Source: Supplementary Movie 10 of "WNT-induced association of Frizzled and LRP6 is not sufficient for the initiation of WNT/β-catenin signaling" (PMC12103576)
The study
The authors ask how different WNT ligands act on the receptor Frizzled 5 (FZD5) and the co-receptor LRP6, using energy-transfer assays, signalling readouts, RNA sequencing and single-molecule tracking in living cells.

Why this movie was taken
It belongs to a set comparing untreated, WNT-3A-treated and WNT-16B-treated cells at early and late times. This one is late WNT-16B (100 nM; 10-30 min in the movie legend, 11-25 min in the text). CHO-K1 cells transiently express, at low density, SNAP-FZD5 (SiR-647 dye) and Halo-LRP6 (R110 dye), imaged by TIRF microscopy at 37 °C. The movie is not the raw fluorescence but computed single-particle tracks from Supplementary Movie 9, on a white background: magenta, FZD5; green, LRP6; blue, co-locomotion of the two. Images were acquired every 33 ms (400 per sequence); this file has 100 frames, and how they map onto the originals is not stated. Playback is described as real time. No clock or scale bar is visible in the frames supplied.

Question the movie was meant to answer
How do individual FZD5 and LRP6 molecules move, and where and for how long, if at all, do they travel or stay together, late after WNT-16B addition?

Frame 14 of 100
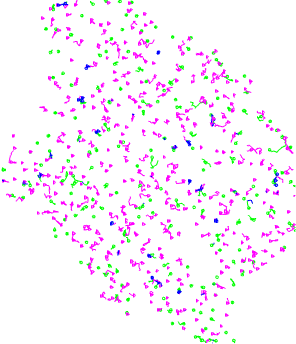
FZD5, a seven-pass receptor, and LRP6, a single-pass co-receptor, diffuse in the basal plasma membrane of a living CHO-K1 cell. In canonical signalling, as known from other work, WNT-3A binds the Frizzled's extracellular domain and LRP6 at the same time; Dishevelled and Axin then gather beneath them, LRP6 is phosphorylated and β-catenin is stabilised. This experiment asks whether WNT-16B, present for at least ten minutes, also holds the two receptors together.

At this moment most receptors move separately. FZD5 tracks outnumber LRP6 tracks, and both are scattered across the cell's footprint, with no large-scale gathering of either. Some molecules have left short, wandering paths, as expected of diffusion, while others have barely moved or were only just detected. Joint segments are drawn at about forty scattered sites, but a segment stays on its track after the contact ends; only those whose tips still move, roughly fifteen to twenty, are pairs now. Several are compact knots, suggesting confinement, perhaps by the cortical actin mesh or clathrin-coated structures, neither of which is labelled. Others continue into FZD5-only or LRP6-only stretches, so receptors can travel alone as well as together. Co-locomotion means proximity within the tracking tolerance, not proven binding; brief chance encounters are possible, so how long pairs last will be informative.

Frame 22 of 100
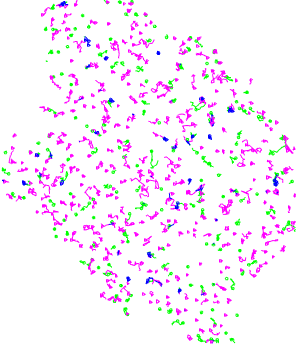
The two receptors keep meeting and parting. New co-locomotion begins at several scattered sites while other pairs end, so the paired population turns over without gathering in one region. Right of and below the cell's middle, an FZD5 wanders up to an LRP6, and from about frame 19 the two stay together in a compact knot through the rest of the interval. This is what capture looks like, whether by direct binding, a shared WNT-16B complex, or a membrane trap holding both.

Near the cell's right margin, the two receptors separate around frame 16 and are paired again from frame 18. A return within a few frames fits a small membrane patch that keeps bringing receptors together, or rebinding, better than a single chance crossing, although several neighbouring molecules are close enough to swap places. In the upper left, a compact pair is lost early, leaving an FZD5 track; LRP6 may have dissociated, bleached or escaped tracking. Most FZD5 and LRP6 still diffuse separately, and their lengthening paths partly reflect accumulated history. Because the frame mapping is unknown, I would not convert these persistences into lifetimes.

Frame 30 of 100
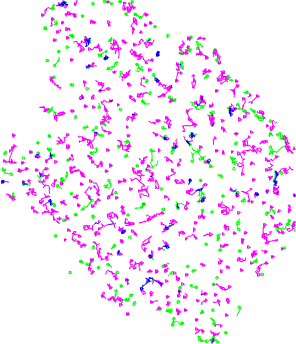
Paired receptors now show two behaviours, so trapping cannot be the whole explanation. Toward the cell's lower end, one FZD5–LRP6 pair keeps travelling, extending its curved joint path from a hook into a longer arc; the right-margin pair also advances a short way. Two molecules repeating each other's steps across open membrane are more likely physically linked, or carried in one small complex, than held in a fixed corral. Another pair in the upper part of the cell stays in a tight knot, where confinement remains plausible. The upper-left knot stops changing after about frame 26, when a separate LRP6 appears beside it, so it may by then be only the record of a finished contact.

Many associations are brief. Left of the cell's middle, one pair appears and is gone within a few frames, leaving separate-receptor tracks, as chance or weak encounters would. A compact pair near the centre also ends, leaving mainly an LRP6 track; FZD5 dissociation, bleaching and lost tracking remain possible. New pairs form elsewhere, so the paired receptors remain a scattered, exchanging minority. This movie alone cannot attribute either behaviour to WNT-16B.

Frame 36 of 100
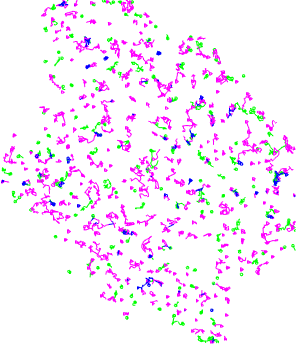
Paired receptors can leave an apparent trap together, although only briefly. In the upper right, a pair shifts from a tight knot into a short joint excursion and is covered by an FZD5-only path by the end. Below and a little left of the middle, a pair that has just formed spreads its joint track sideways, with a short break. Confinement followed by shared steps suggests hopping between membrane compartments, perhaps past cortical actin barriers; a moving complex or small carrier beneath the membrane is also possible.

At the right margin, a branch of joint track toward the cell edge appears in the last two frames where a second LRP6 had been sitting alone beside the pair. A neighbouring encounter explains it at least as well as the first pair hopping.

Encounters continue. Right of centre, an FZD5 that had wandered widely alone becomes paired near an LRP6, but only in the last frames, too briefly to call binding. Below centre, one compact pair is lost almost at once, leaving FZD5, and another nearby ends as its LRP6 moves to one side alone. The lower-end pair barely extends its arc, so its earlier run looks more like diffusion than sustained directed transport. Pairs remain a scattered minority.

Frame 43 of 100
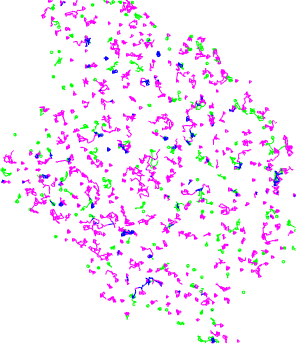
Fresh encounters are turning into shared movement. Left of centre, FZD5 and LRP6 paths already overlapped in one small patch; the two now become paired there, and the joint track then lengthens outward. Local confinement probably raises the odds of meeting, while the shared steps suggest they are at least transiently linked. The lower-end pair runs on again after its pause, a stop-and-go pattern compatible with diffusion between membrane compartments. The late encounter right of centre has also persisted and moved, so it now looks less like a chance crossing.

Separation remains common. A wandering FZD5 in the upper part of the cell pairs for only a few frames, and on the left one pair is lost, reforms nearby, then shrinks again, as rebinding or intermittent detection would produce. The upper-right pair is mostly lost. At the right margin, separate FZD5 and LRP6 paths come to lie over the outward branch, and by the end the joint track beside it has stopped growing, so the contacts there have probably ended for now.

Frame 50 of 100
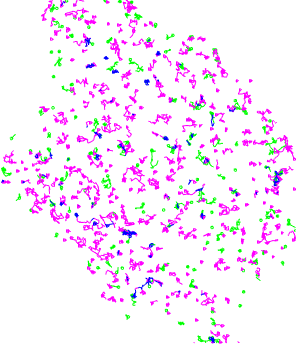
Pairing still comes in two time classes, and most encounters remain short. Toward the lower end, the travelling pair stays together but barely advances, lingering at the tip of its arc, which again fits intermittent diffusion better than directed transport. A compact pair below and right of centre forms early and stays put. Left of centre, overlapping FZD5 and LRP6 tracks become a pair only near the end, consistent with local confinement raising the odds of meeting.

In the upper right, a narrow joint segment comes into view without any new meeting. The FZD5 track that had covered it ends by frame 46, exposing the record of an earlier contact, while the LRP6 at its upper end sits alone. Such segments show where receptors once met, not that they are still together.

Other encounters fail. The pair right of centre that had persisted ends almost at once as its FZD5 track is lost, another near it strengthens, then shrinks back, and several compact pairs on the left are lost or reduced. Dissociation, bleaching and missed detection all remain possible. Several upper knots persist almost unmoved, so confinement still explains much of the proximity that lasts.

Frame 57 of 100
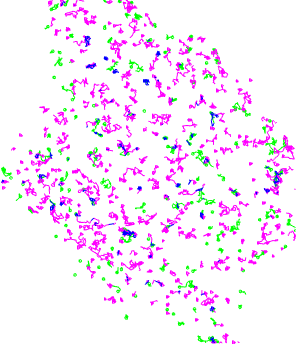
The most mobile FZD5–LRP6 pair has stopped being tracked as a pair, so shared movement is no guarantee of a lasting bond. Near the lower end, most of its long joint arc disappears early in the interval. Separation, bleaching of either dye, missed detection or departure from the TIRF layer, including uptake, could each end it; the tracks alone cannot choose between them.

Other pairs also turn over. Below the centre, a pair makes a few joint steps and then comes apart around frame 55, with FZD5 and LRP6 both still tracked and heading to different sides, so this one separated rather than bleached. Left of centre another reverts to overlapping separate tracks, so staying close does not ensure continuous pairing. Meanwhile an FZD5 near the middle becomes paired and holds a small spot through the last frames, a new pair near the right margin takes a short joint path, and more pairs appear on the left.

In the upper right, an FZD5 reaches the LRP6 that had been sitting alone at the end of the old joint segment and is paired with it from about frame 54. An LRP6 that stays put while FZD5 comes to it looks confined or anchored. Several upper knots barely move, so confinement still accounts for much of the lasting proximity.

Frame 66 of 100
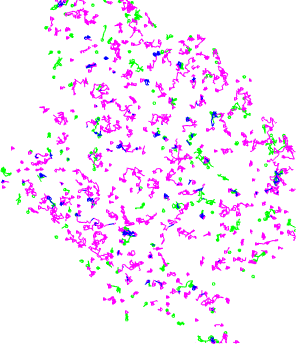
FZD5 and LRP6 are still exchanging partners at scattered sites, and several new pairs form where the two receptors were already neighbours. In the upper right, an FZD5 beside an LRP6 becomes paired early in the interval and stays so. A second pair forms just below and also holds. Nearer the centre, another encounter grows into a small loop of joint movement, suggesting that some meetings become short-lived linkages. One more pair, just left of the upper-right loop, appears only at the end and is too young to judge.

Compact pairing is not permanent either. A large upper-left knot vanishes early and an LRP6 sits there alone for a few frames before a much smaller pair appears at almost the same place. Re-detection, or a membrane site that repeatedly traps receptors, could explain this. The middle pair that had just formed reverts almost at once to an FZD5 track as its LRP6 is lost, through separation, bleaching or missed detection.

The pair at the top of the upper-right loop is still active and makes a short joint excursion sideways, which favours at least transient linkage. The right-margin joint track does not change while FZD5 paths keep accumulating around it, so it is now better read as retained history than as a standing pair.

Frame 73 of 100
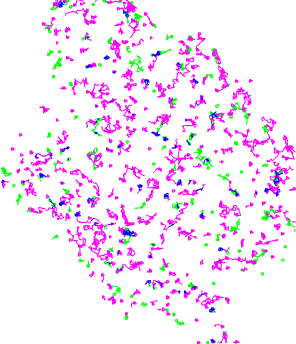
FZD5 and LRP6 keep meeting and parting, and this interval shows both outcomes clearly. Right of centre, an FZD5 sitting inside the area an LRP6 had been exploring registers as paired for only a couple of frames around frame 69; its track then ends, leaving the LRP6 still exploring the same area and carrying the record of the contact. Overlapping confinement can bring the receptors within range without holding them together. New compact pairs also form near the centre and toward the lower right.

In the upper part of the cell, a straight LRP6 path beside a persistent pair comes fully into view when the FZD5 tracks lying over it end. That LRP6 had been wandering there separately, so it is a neighbour and not a partner breaking away. The young pair left of the upper-right loop dwindles and is gone, so that encounter was brief. Near the right edge, a broad LRP6-only track ends abruptly, so bleaching or loss from the TIRF layer can end tracks without any partner separating.

The pair at the upper-right loop takes a few more small joint steps early on and then stops changing, while the right-margin joint track is unaltered.

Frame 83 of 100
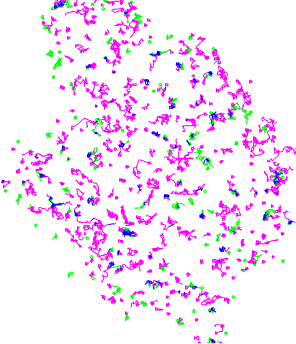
FZD5 and LRP6 are still recruiting partners from their immediate surroundings, and several of the new associations last. In the upper right, an FZD5 reaches an LRP6 that had been alone and becomes paired from mid-interval onward; another pair forms early beside the persistent loop and stays there. Toward the right edge, an LRP6 track becomes paired and the joint knot enlarges, with little net travel. These fit local confinement promoting encounters, followed by transient linkage or shared trapping.

Left of centre, a joint track gains an arm toward where another pair had been, either through shared movement or because the tracker linked neighbouring molecules. In the upper middle, an FZD5 and an LRP6 pair from about frame 76 and move about within a small area; in the last frame the LRP6 stands clear of the site while FZD5 remains, so this encounter seems to end by separation and not by bleaching.

At the right margin, FZD5 paths go on accumulating over an unchanged joint track. Many FZD5 molecules pass through this patch without adding to the pairing.

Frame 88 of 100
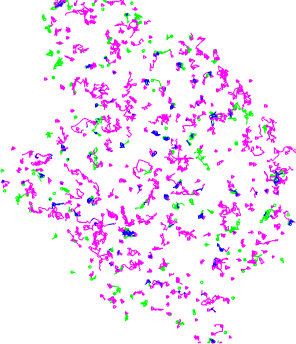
FZD5 and LRP6 keep pairing from overlapping or neighbouring positions, while earlier pairs dissolve. Just right of centre, an FZD5 beside an LRP6 becomes paired early and the joint track grows and persists. Toward the lower right, a broadly wandering FZD5 becomes paired only in the last frames, too late to judge, while the pair just above it makes a short shared excursion, suggesting transient linkage or release together from a small compartment.

The clearest separation is in the upper middle. The LRP6 that had just left its partner moves away alone over about a micrometre in a few frames, while FZD5 stays near the meeting place. An LRP6 freed from a small area can therefore move quickly, so its earlier slowness came from the site or the partner. The right-edge knot that had enlarged reverts mostly to LRP6; there FZD5 could have unbound, bleached or been missed. Near the lower margin, an LRP6 is already some distance from its old joint segment when its track ends and the segment goes with it, so the disappearance does not mark the end of that contact.

Left of centre, the joint track loses one arm while the other remains. Overlapping separate tracks now explain that arm better than shared movement.

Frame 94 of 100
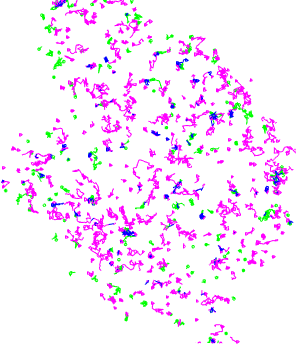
FZD5–LRP6 association is still reversible, with formation and loss both plain here. Left of centre, inside an area an LRP6 had been exploring, a compact pair appears mid-interval and holds to the end. Earlier traces of pairing at this spot suggest repeated encounters within one small membrane domain, or intermittent detection. In the upper right, a joint knot that had scarcely changed puts out a short joint arm from frame 92, as expected if two linked receptors slip out of confinement.

Other encounters are short. Right of centre, a widely wandered LRP6 is paired for only a couple of frames before its long track ends, so bleaching or lost tracking may have cut that contact off. A central pair reverts early to FZD5 as its LRP6 steps away and is then lost. Toward the lower right, the FZD5 that I left unjudged goes back to being largely unpaired, which fits a weak or chance contact.

Beside the right-margin patch, a small separate pair becomes active in the last frames, while the older joint track there stays unchanged. The area still brings the two receptors together, but in passing encounters.

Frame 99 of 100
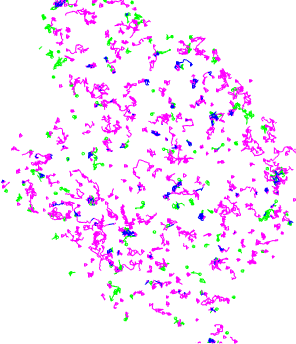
FZD5 and LRP6 end the sequence as they began, mostly separate, with a scattered minority paired and still exchanging. The clearest shared movement is in the upper right, where the pair that had put out a short arm carries it on into a longer hook over several frames. Two receptors taking the same successive steps are probably linked at least transiently. The pair just below also extends slightly.

Brief meetings continue: right of centre, an LRP6 pairs mid-interval, then returns mostly to travelling alone, and near the right edge a new pair makes a short joint path before LRP6 steps on alone from its tip. In the upper middle, the LRP6 that had walked away from its partner is lost next to another joint segment, which remains; the two belong to different molecules, and the lone LRP6 bleached, left the TIRF layer or escaped tracking without a new pairing being seen.

Both durable and fleeting proximity therefore occur late in WNT-16B. Only comparison with untreated and WNT-3A-treated cells can show whether the ligand changes either.

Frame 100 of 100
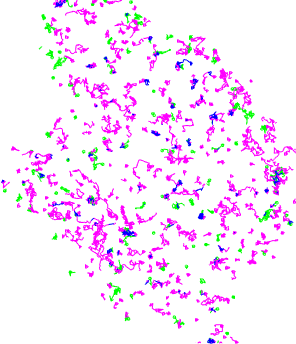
FZD5 and LRP6 barely rearrange over this single frame step, and the overall pattern holds: most receptors are separate, with scattered pairs among them. In the upper part of the cell, an FZD5 at the end of its path registers as paired with an LRP6 that was already beside it. Just below the cell's middle, a compact pair shrinks to a smaller joint spot with FZD5 and LRP6 marks around it. One frame cannot separate binding or release from the two molecules drifting across the tracking tolerance. Left of the upper middle, an LRP6 track is lost beside a small FZD5 mark that still carries a trace of pairing, so bleaching or missed detection remains as likely as dissociation.

The upper-right hook and the right-margin joint track are both still drawn at the end. The hook records a recent shared movement, which leaves transient linkage best supported there; the right-margin track has long stopped changing and records past contact, so it says nothing about pairing now.

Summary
FZD5 and LRP6 diffuse in the basal membrane, mostly apart, and a scattered minority co-locomote throughout. Joint segments stay drawn after contact ends: the number of sites carrying one rises from 7 to about 95, while only about 14 pairs are active at a time. Half the pairing episodes last two frames or fewer, and about one in twenty exceeds 11. The main exception is the lower-end pair, together with brief gaps from about frame 12 to 51 over almost 2 µm. A lower-central pair forms at about frame 30 and is active for some 20 frames. In the upper right, a loop segment drawn before frame 14 is uncovered at frame 46, and a new FZD5 pairs with the LRP6 there from about 54; another site sends out a joint hook at 92–98. At 76–88 a pair forms, separates, and its LRP6 moves off about a micrometre. The right-margin joint track has hardly changed since about frame 42. If the frames are consecutive originals they span about 3.3 s; if every fourth, about 13 s. Mean signal in the source fluorescence, background included, falls by about 60% for FZD5 and 35% for LRP6, so bleaching probably ends many tracks.

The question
Largely answered for this cell. Individual FZD5 and LRP6 molecules wander or stay confined, and meet across the whole footprint, mostly for a few frames. Some pairs travel together (lower-end arc, frames 12–51; upper-right hook, 92–98). Late WNT-16B does not visibly raise pairing. The first frame shows 7 pairs here, 3 in the untreated cell, 10 in the early WNT-16B cell and 5 for LRP6 with the unrelated β2 adrenergic receptor, against 86 after late WNT-3A. Active pairs average about 14 here, 11 untreated, 12 with the β2 receptor and 40 with late WNT-3A. Most pairing here is therefore at the level expected of chance or shared confinement. This compares one cell per condition, so it is not a statistical test, and co-locomotion does not prove binding. True durations remain unknown because frame mapping is unstated and tracks also end by bleaching or missed detection. In binding assays on other cells, Wnt16 had the weakest overall affinity for Frizzleds among Wnt3a, Wnt5a and Wnt16 (PMC12153800).

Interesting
First, the right-margin site coincides with a patch where FZD5 signal in the source movie is four to six times the cell median, while LRP6 is less than twice its median. FZD5 paths accumulate there, yet the joint track stops growing after about frame 42. Crowded FZD5 may explain the repeated early contacts. Confidence is moderate for the patch, low for its cause: a coated structure, an adhesion or a bright aggregate. Co-imaging clathrin and paxillin would test this.

Second, LRP6 is more confined here than without ligand. Its trails cover about 2,100 pixels at the end, against about 6,100 in the untreated cell and 6,300 in the untreated β2 receptor cell, and about 3,000 in both the early WNT-16B and late WNT-3A cells; FZD5 steps are alike in this, the untreated and the late WNT-3A cell. WNT-16B might slow LRP6 without joining it to FZD5, perhaps through another Frizzled or endocytic adaptors, but labelling, track length and cell differences could also produce it. Confidence is low to moderate. LRP6 diffusion measured in many cells, with and without endogenous Frizzleds, would test this.

Third, mobile pairs alternate lingering with joint excursions, as in the lower-end arc and upper-right hook, and one LRP6 moves fast after leaving its partner. Linked receptors may hop between actin-bounded compartments. Confidence is low with so few examples. Faster tracking with actin perturbation, compared with simulated chance pairs, would help.

